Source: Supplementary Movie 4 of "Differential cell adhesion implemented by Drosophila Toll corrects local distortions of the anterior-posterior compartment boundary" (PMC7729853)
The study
The authors film the abdominal epidermis of living Drosophila pupae, where histoblasts of the anterior (A) and posterior (P) compartments meet at a boundary. They test what the transmembrane receptor Toll-1 does in cells at this boundary, using knockdown by short hairpin RNA.

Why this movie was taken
It follows an A cell at a place where the A/P boundary is locally distorted, in a Toll-1 knockdown animal; a matching movie shows a control. Single confocal view. Green outlines the cell junctions (probably E-cadherin::GFP, used for the paper's cell tracking). Blue marks P cells (probably the hh::mTurquoise2 reporter); cells without blue are A cells. Anterior is probably to the left, as in the paper's figures. There are 61 frames. The interval is not stated for this movie (the paper used 15 s, 3 min or 5 min). No clock or scale bar is visible in the frames seen. The pupal age is not given for this movie; related analyses used about 21–24 h after puparium formation.

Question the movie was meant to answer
In the knockdown, how do the area and shape of the A cell, its contacts with P cells and its vertices on the boundary behave over time?

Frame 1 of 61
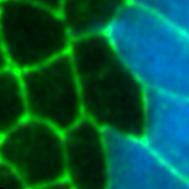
The pupal abdominal epidermis is built from histoblasts, small epithelial cells joined by adherens junctions that carry adhesion and the pull of cortical actomyosin. A and P histoblasts belong to separate lineages; P cells express hedgehog, reported here by the hh marker. The two populations normally stay apart while cells divide and rearrange, and in this and other fly epithelia actomyosin tension along heterotypic A–P junctions helps keep the border smooth. Toll-1, a leucine-rich-repeat transmembrane receptor, could add to this by changing adhesion or tension. Its knockdown tests whether a cell caught in a local distortion can still be brought back into line.

At the start, one hh-negative A cell bulges posteriorly, forming that distortion. It keeps A neighbours on its anterior side but is wedged among three P cells, so more than half of its outline appears to be heterotypic. Two P–P junctions end on it, giving two vertices where one A cell meets two P cells, and at each end of its P contact lies a vertex shared with another A cell. The heterotypic junctions are continuous and nearly straight, so adhesion is evidently intact and they are probably under some tension, though a still frame cannot measure it. Whether the cell retracts, holds or loses contacts is the open question.

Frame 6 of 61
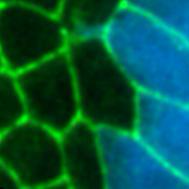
The A cell is contracting apically, with its posterior end pulled in most. Its outline has lost roughly a tenth of its area. The two vertices where P–P junctions meet it have moved anteriorly more than its A–A junction has, beyond the general drift of the tissue. The heterotypic junction between these vertices shortens, and its lower P contact shortens a little too. The movement is gradual, and the cell keeps all its neighbours. Actomyosin contraction, at heterotypic junctions or across the apical surface, probably drives this, but myosin is not shown and a pushing P tissue could contribute. Toll-1 knockdown has therefore not blocked inward movement, though the shrinkage could still reverse.

At the vertex shared with the upper A neighbour, hh marker now extends anteriorly along the A–A junction, growing clear from frame 4 onward. The adjacent P cell is probably extending a thin protrusion over or under the A cells. Part of the A–A junction remains visible, so this need not be a neighbour exchange.

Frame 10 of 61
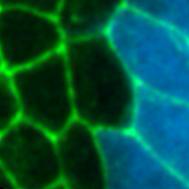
The A cell has relaxed, and the apical contraction, deepest at frame 7, is reversing. By frame 10 it has regained roughly a tenth of its area, largely undoing the loss. Its anterior A–A junction moves anteriorly along with the neighbouring A cells, while the upper P–P vertex on its posterior face hardly follows, so the cell widens between them. The heterotypic junction between the two P–P vertices stops shortening, lengthens slightly and bows toward P. The lower P–P vertex behaves differently: it keeps advancing beyond the tissue drift, and the lower P contact shortens by about 15% even as the cell expands. Pulsed actomyosin, known to drive reversible area changes in other epithelia, would explain the area cycle, although pulling by the A neighbours could also stretch the cell. Inward movement is thus kept at one vertex and not at the other; whether Toll-1 loss affects this needs the control and more cycles.

The P protrusion was transient: hh marker withdraws from frame 8, leaving only a faint trace, and the upper A–A junction appears continuous again. This supports a protrusion overlapping the A cells rather than a neighbour exchange, and all contacts persist.

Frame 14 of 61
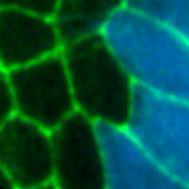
The A cell goes on expanding until frame 12, then contracts abruptly, losing a fifth of its area in two frames and ending about 14% smaller than at frame 10. Its lower P–P vertex moves anteriorly throughout, and the shortest heterotypic junction, beneath the cell, loses a further tenth or so, adding to the shortening already under way during the previous relaxation. In frames 13 and 14 the lower end of the anterior A–A junction moves posteriorly, against the anterior drift of its A neighbours. The cell thus closes in from both sides, which favours contraction within it over simple pushing by P cells. A medial actomyosin pulse would fit, though myosin is unseen.

The upper P–P vertex does little more than follow the drift, and the heterotypic junction between the two P–P vertices loses its bow but hardly shortens. Contraction therefore reshapes the posterior face unevenly. Repeated contraction survives Toll-1 knockdown; the open question is whether the lower vertex slips back when the cell relaxes. All three P neighbours are kept, while the very short contact with a fourth A cell, at the anterior upper corner, is dwindling.

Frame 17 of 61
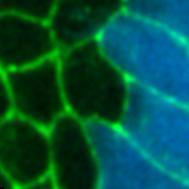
The A cell has stopped contracting by frame 15 and is redistributing its shape at nearly constant apical area. The lower P–P vertex has not slipped back; it moves anteriorly a little beyond the tissue drift. The lower end of the anterior A–A junction, however, gives back its posterior movement and shifts further anteriorly, so the cell widens across its lower half. Any medial pulse has therefore probably eased, with the more compliant A–A side yielding while the posterior vertices stay forward.

Heterotypic contacts now change in opposite ways. The upper one shortens by roughly a tenth and bows into the A cell, consistent with relatively high pressure in the upper P cell. The lower one lengthens again, recovering part of its earlier loss, as the lower P cell's tip advances along the A cells. Forward movement of P cells thus probably contributes too, alongside contraction. Toll-1 knockdown has not prevented this vertex advance, but it permits re-expansion of a P contact.

No P neighbour is lost. At its anterior upper corner, though, the A cell's short contact with a fourth A cell has collapsed, so four A cells now appear to meet at one vertex, a usual midpoint of neighbour exchange.

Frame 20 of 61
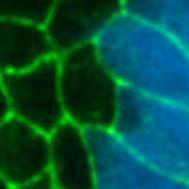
The A cell has begun a third contraction, losing roughly a tenth of its apical area, this time mostly by drawing in its posterior face. Both P–P vertices move anteriorly beyond the drift: the lower from frame 18, the upper mainly in frames 19 and 20. The upper vertex, which lagged during the previous contraction, is now catching up. The anterior A–A junction barely moves anteriorly but lengthens slightly, leaving the cell narrower along the A/P axis.

The lower P contact gives back most of its recent regrowth and the upper one shortens slightly, while the middle contact straightens with little length change. A medial pulse or tension along the boundary would fit; pushing by P cells remains possible. Gains by one vertex thus carry across cycles despite Toll-1 knockdown, while contact length still fluctuates.

A small junction-marker focus separates from the lower contact, perhaps internalised cadherin or a retracting membrane fold. An hh-marker-poor patch widens inside the middle P cell beside the retreating junction; an underlying A-cell process or an organelle could explain it. All three P neighbours remain, and the A–A four-way vertex is not yet clearly resolved.

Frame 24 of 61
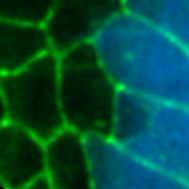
The A cell has relaxed from its third contraction, regaining roughly 15% of its apical area since frame 21, mainly by elongating along the boundary rather than widening along the A/P axis. Its lower vertices move away from its upper ones, mostly from frame 22, and its anterior A neighbour lengthens in parallel. This suggests tissue stretch or shared relaxation, not only the end of a medial pulse in this cell; myosin is unseen.

The two P–P vertices largely hold position while nearby A cells drift anteriorly, so their advance pauses and slips slightly relative to those neighbours. The upper P contact lengthens by roughly 15% and the middle one slightly, but the lower contact stays short. In this Toll-1 knockdown cell, heterotypic contacts therefore still re-expand unevenly.

The hh-poor patch in the middle P cell keeps widening as the A cell relaxes and gains a faint junction-marker rim. That somewhat favours a membrane-bounded A-cell process overlapping the P cell, though a large vacuole remains possible.

The A–A four-way vertex now resolves into a short new junction between the anterior and upper A neighbours, so the A cell has lost its fourth A neighbour in a true exchange within the A compartment. Its P contacts all persist.

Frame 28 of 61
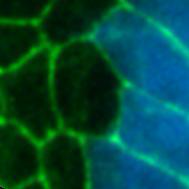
The A cell undergoes its largest relaxation so far, regaining roughly 30% of its apical area since frame 24, now mainly by widening along the A/P axis. Its anterior junction moves forward with the drifting A neighbours, while both P–P vertices slip posteriorly against that drift, the upper one more. The advance made during earlier contractions is therefore partly lost, so those gains were not securely locked in. Whether Toll-1 loss explains this needs the control.

The heterotypic contacts all lengthen, the lower one most, by nearly a fifth. The upper contact loses its bow into the A cell and the middle one bows toward P, suggesting higher A-cell pressure or weaker junctional tension; stretch from A neighbours could contribute.

The hh-poor patch in the middle P cell shrinks toward the A cell and disappears by frame 26, favouring withdrawal of an overlapping A-cell process over a stable vacuole. Another hh-poor area then appears in the upper P cell, beside its contact. No neighbour is lost.

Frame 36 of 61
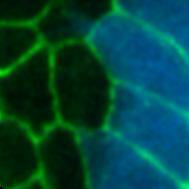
The A cell undergoes a fourth and strongest contraction, losing about a third of its apical area by frame 33, then regains roughly a tenth by frame 36. All three heterotypic contacts shorten together, by about a fifth to a quarter. The upper P–P vertex advances furthest, mostly between frames 29 and 33, while the lower A–A vertex moves posteriorly. Such inward movement from both sides again favours a medial actomyosin pulse, with boundary tension possibly contributing.

As the cell relaxes, its A–A junction drifts anteriorly, but the upper P–P vertex slips slightly posteriorly and the lower one roughly stalls. The middle and lower contacts partly lengthen; the upper stays near its shortened length, its inward bow reversing toward P. Toll-1 knockdown thus leaves strong contraction intact, with its gain only partly kept so far.

Diffuse hh marker again reaches beneath or over the upper A neighbour, while the hh-poor area leaves the upper P cell and another appears in the middle P cell, consistent with reciprocal, transient overlap. No neighbour is lost.

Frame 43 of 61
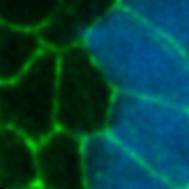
The A cell relaxes a little further, to frame 38, then undergoes a shallow contraction of about a tenth, ending slightly smaller than at frame 36. The upper end of its anterior A–A junction moves posteriorly, mainly after frame 39, against the drift of A neighbours, so the cell narrows at its upper end. Withdrawal there lengthens the junction won in the earlier A–A exchange: the contact between the anterior and upper A neighbours roughly doubles, while the cell's own contact with the upper A neighbour shortens by about a quarter.

Neither P–P vertex advances relative to the tissue. The upper one instead slides along the boundary toward the lower one, so the heterotypic contacts uncouple: the upper lengthens by about 15% and bows into the A cell again, while the middle and lower shorten by roughly a tenth. The upper P cell also lengthens its contact with the upper A neighbour by about a fifth, suggesting that it expands or presses forward. Conversely, the lower P cell's tip retreats as the lower A–A contact lengthens by about a third. Pressure and tension in neighbours thus probably contribute alongside contraction. In this knockdown cell, shortening of one P contact is offset by growth of another.

The diffuse hh marker beneath or over the upper A neighbour retracts to a patch near the shared vertex. No further neighbour is lost.

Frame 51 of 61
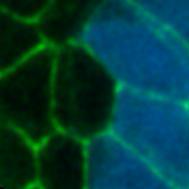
The A cell stays near its small size until about frame 48, then relaxes, ending nearly a fifth larger and taking on a rounder, fuller outline. Both P–P vertices slip posteriorly, the upper one more, while the anterior A–A junction bows forward mainly at frame 51. More of the fourth contraction's advance is thus lost, consistent with easing medial contractility and higher pressure in the A cell, though myosin is unseen. The upper P contact keeps its length but loses its bow into the A cell, as if the pressure difference with the upper P cell has evened out. The middle contact lengthens slightly.

A tongue of hh marker appears inside the A cell's lower anterior corner, along its contact with the lower A neighbour. It builds from frame 44, peaks near 48 at more than twice the level in the cell's centre, and fades by 51. The lower P cell is probably sending a thin process beneath or over these A cells, as the upper P cell did earlier. The hh-poor patch in the middle P cell clears, while another appears in the upper P cell beside the upper A neighbour, again suggesting transient overlap.

Junction marker leaves a gap along the upper A–A contact by frames 50–51, perhaps from locally reduced cadherin or tilt out of the focal plane; no exchange follows so far. All current neighbours remain.

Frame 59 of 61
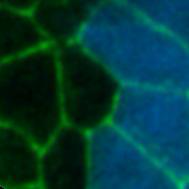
The A cell stays expanded until frame 55, then contracts abruptly, losing about a fifth of its apical area within two frames, but this time its P–P vertices are not pulled anteriorly. The anterior A–A junction straightens by frame 54 and its lower end moves posteriorly. Mainly from frame 55 to 58, the lower P–P vertex slides along the boundary toward the upper one, which stays in place or shifts slightly posteriorly. A medial pulse could drive this, with the A side now yielding more than the P side; the anterior A neighbour expands by about a fifth alongside and may push.

The middle and lower P contacts shorten by roughly a tenth, while the upper one lengthens by about 15%, mostly before the contraction. Junction marker strengthens along the shortening middle contact, as if cadherin is being concentrated there, though membrane tilt could contribute. In this Toll-1 knockdown cell, contraction and vertex advance are thus separable: the cell shrinks without retreating from P territory.

The A–A exchange also reverses. Between frames 57 and 59 the junction gained by the anterior and upper A neighbours collapses, and four A cells again meet at one vertex. The upper A–A contact shortens by about a quarter, with a dim stretch beside that vertex.

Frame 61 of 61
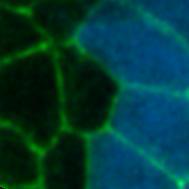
The A cell has stopped contracting and elongates along the boundary, with only a few per cent gain in apical area. Its lower P–P vertex slides away from the upper one, which stays in place, so the middle P contact recovers about a tenth of its length while junction marker along it dims. That reversal fits cadherin being concentrated as the contact shortened and diluted as it lengthened, although membrane tilt remains possible. The lower P contact shortens slightly and flattens. At the cell's upper end, the vertex it shares with the upper A neighbour and upper P cell moves anteriorly, so the upper A–A contact shortens further, and four A cells still meet at the adjoining vertex.

The A cell thus ends still wedged among the same three P cells, with both P–P vertices kept; only its A neighbours have rearranged, and reversibly. In this Toll-1 knockdown cell, repeated contraction and adhesion persist. The lower P contact has kept most of its shortening, about half its initial length, but the upper one has regained all of its loss. This uneven retention would fit a weakened ability to stabilise each gain, but one cell cannot attribute that to Toll-1.

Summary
Histoblasts are joined by cadherin junctions and reshaped by actomyosin; raised junctional tension along the abdominal A–P boundary helps keep the compartments apart [PMC10022687]. In this Toll-1 knockdown, the hh-negative A cell pulses rather than retracting steadily. It contracts to frame 7, relaxes by 12, contracts in steps to 15 and 21, then re-expands strongly by 29. The strongest contraction, about a third of its area, ends at 33. A shallow cycle follows (38, 43), the cell swells by 53, and it loses a fifth abruptly between 55 and 57. Times are frame numbers because the interval is unstated.

Contraction often draws the P–P vertices anteriorly; relaxation returns much of the gain. The cell ends about a quarter smaller yet wedged among the same three P cells. Its A neighbours do rearrange: a short contact with a fourth A cell collapses by about 17, a new junction separates them from about 22, and this collapses back to a four-way vertex by 59. Medial myosin pulses probably drive the cycles, but neighbours may also push or pull, and myosin is unseen.

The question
The movie answers this partly. Area fluctuates and ends about a quarter below its start, while the outline becomes more compact and pointed toward P. Total P contact falls by about a fifth, nearly all by frame 33. The lower contact roughly halves and keeps most of its loss, the middle one shortens by about a fifth, and the upper returns to its original length. Beyond drift, the lower P–P vertex gains clearly; the upper advances (to 20–22, and again at 29–33) but slips fully back (22–29, 43–54).

In the matching control, one A cell also swings by about 30% in area, its P contacts also re-extend at each relaxation, and total P contact falls by a similar fraction. Its P–P vertices seem to slip back less (about a tenth of cell width, against up to a quarter here). This hints at poorer stabilisation in the knockdown, resembling the reversals seen when a junctional ratchet is lost in the fly embryo [PMC5589913], but one cell each cannot assign it to Toll-1.

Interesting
First, hh marker reaches over or under A cells (frames 4–8, 33–38, 44–50), while hh-poor patches appear inside P cells (24, 28, 51). Reciprocal protrusions might let compartments probe or pull each other. Confidence is moderate for overlap, low for function; z-stacks with mosaic membrane labels, then protrusion inhibition, would test it.

Second, the A–A exchange is reversible while every P contact persists. Perhaps homotypic junctions yield more easily than heterotypic ones, so pulses remodel the A side instead of moving the boundary. The exchange and its collapse are fairly certain; the explanation is a guess. Comparing exchange rates at A–A and A–P junctions, with ablation to measure tension, would test it.

Third, the three P contacts retain shortening differently, despite sharing one A cell. Local myosin, cadherin turnover or pressure from individual P cells could set this. I am confident of the difference, not its cause. Myosin imaging, junction ablation and cadherin FRAP, in knockdown and control, would discriminate.

